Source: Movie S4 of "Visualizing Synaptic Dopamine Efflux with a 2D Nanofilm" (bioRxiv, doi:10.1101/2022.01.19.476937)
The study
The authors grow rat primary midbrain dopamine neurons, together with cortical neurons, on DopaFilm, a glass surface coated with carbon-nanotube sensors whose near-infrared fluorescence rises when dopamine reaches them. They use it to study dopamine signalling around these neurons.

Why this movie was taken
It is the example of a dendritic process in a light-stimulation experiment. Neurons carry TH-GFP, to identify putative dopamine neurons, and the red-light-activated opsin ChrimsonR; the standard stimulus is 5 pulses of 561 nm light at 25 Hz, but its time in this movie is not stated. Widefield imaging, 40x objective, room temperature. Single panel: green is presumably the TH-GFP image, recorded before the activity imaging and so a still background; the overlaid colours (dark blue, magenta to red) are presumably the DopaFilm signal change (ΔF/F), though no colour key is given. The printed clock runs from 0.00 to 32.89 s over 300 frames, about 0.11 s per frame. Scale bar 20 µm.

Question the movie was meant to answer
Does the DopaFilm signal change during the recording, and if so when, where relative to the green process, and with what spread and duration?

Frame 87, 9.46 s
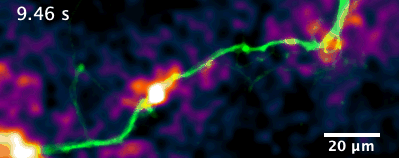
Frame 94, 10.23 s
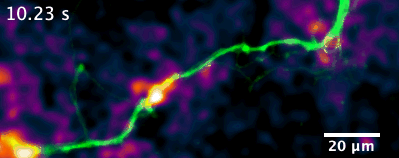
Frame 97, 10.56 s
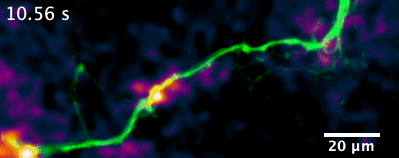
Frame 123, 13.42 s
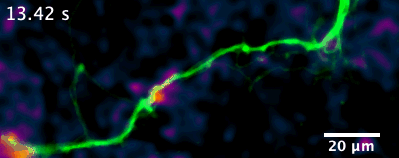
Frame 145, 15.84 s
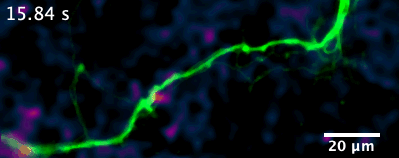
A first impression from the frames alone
The longest-lived core of the 'dendritic' hotspot lies over a thin TH-GFP fibre beside the dendrite, not over the dendrite itself. Seen: as the saturated core shrinks, its last maximum settles about 2-4 µm off the thick process, on one flank (frames 97-171), and brightens again there at frames 171 and 214. When the overlay is dark (frames 35, 188, 197, 220), a faint thin TH-GFP fibre is visible hugging the dendrite through about this position. The notes left an adjacent axon open but did not identify this fibre. Inference: the fibre may be a dopamine axon, or the cell's own fine branch, with a release site here. In that case the movie's dendritic example would be partly axonal. Dendritic membrane on the flank, widefield blur and GFP-to-film registration error remain alternatives.

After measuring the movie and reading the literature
Late glow beside dendrite does not mark fibre
In this one hotspot a thin fibre does run beside the dopamine dendrite and the fading glow does slide to that side, but the glow starts on the dendrite, most of the slide comes from a slow extra signal on that flank, and nothing measured shows that the fibre itself releases dopamine.

What cannot be tested comes first: the fibre's identity, the registration of GFP to film and raw fluorescence are all unavailable, and everything concerns one hotspot in one movie.

The fibre exists. It is a tenth of the trunk's GFP or less, leaves a side lobe of the thickened bend, and runs about 12 µm at 2.5-2.9 µm from the trunk midline. The shrinking glow does slide to that flank, but less than reported: its raw peak moves from 1.07 to 1.96 µm, from the trunk edge into the gap. By frames 240-300 the maximum is about 4 µm out, beyond the fibre.

Evidence against a main fibre source: in both onset frames (2 of 2) the saturated zone is centred 0.54 µm from the midline, on the trunk. The flank then exceeds the nearest trunk point by a near-constant amount (slope 1.02, intercept 0.18, 124 frames). Subtracting any of four late images returns the peak inside the trunk edge in 7 of 7 windows; an earlier one, 201-212, does so in 6 of 7. A synthetic control shows that a slow fibre source of about 2% ΔF/F would have left a visible shift, but one of about 1% would not.

Evidence the other way: a second trunk point decays faster than the flank, so the offset is not constant along the whole trunk. Of two clear late events, 214 peaks on the trunk edge and 231 on the fibre; 112 and 171 do not exceed the field. A sustained source would be subtracted with the background. Slow rises also occur in Figures S4 and S8, and the calcium-free traces in S4 look flat, so a slow signal may be real. I infer baseline drift, from the leaky-minimum baseline and similar late rises far from thick GFP, but this cause is untested.

Figure 6D-F already shows this bend: Bassoon clusters on it, one punctum in the side lobe where the fibre joins, none on the free stretch. That fits release at the bend but does not prove it. The authors report no axons tracking dendrites; the MAP2 panels they cite are other fields, so the fibre's identity here stays unshown.

Verdict: fibre confirmed, slide smaller than stated, fibre-release reading not supported but weak release not excluded (15%). 'Artefact' refers to the apparent displacement and is my best judgement, not proven. Raw fluorescence and MAP2 staining of this field would decide.

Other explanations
(a) Weak or sustained release from the thin fibre (axon or fine branch) added to trunk release: about 15%. For: core within about 1 µm of it, event 231, weak sources pass the subtraction. Against: onset on trunk, peak later beyond the fibre, no Bassoon there.
(b) Main release from the side lobe where the fibre joins, with one Bassoon punctum: about 10%. Against: by-eye mapping puts the punctum about 3 µm from the late core.
(c) Misregistration as sole cause: about 5%. A fixed shift cannot move the centre within a movie; shift searches conflicted and were weak; registration itself is unverified.
(d) Noise or palette artefact alone: about 5%. Flank exceeds trunk in all frames 97-300, but GFP pixels decode worse.

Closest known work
PMC9363124 (eLife version, opened, passages) is nearest: same no-axon claim, and activity co-localised with Bassoon clusters (Fig 6E,F). It also reports release from fine dendritic processes, so a releasing fine branch would be of a known kind. Left as new: only that the late maximum slides to the flank and that the fibre here is not identified. PMC6754207 (RIM, opened, passages): D2-current evidence for active-zone machinery in somatodendritic release; says it is not known whether RIM is present there; no imaging of a fibre beside a dendrite in the passages. PMC12776082 (Munc13, abstract opening only): same theme.

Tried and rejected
GFP-shift registration search: flat optima, conflicting shifts of (6.5,-6.1), (4.5,4.0), (-11.2,1.5) px; uninformative, and 100% overlap of the late core at (13.7,-6) px is trivial for a small blob. First decode gave speckles on GFP, replaced. Noisy-pixel idea rejected: flank quiet before stimulus; only late mean is high (percentile 0.993). Simple constant offset over the whole trunk rejected: fails at (157,86). Brightenings 112 and 171 dropped as evidence: not above the field. Searches on axon-dendrite contact gave nothing on this site.

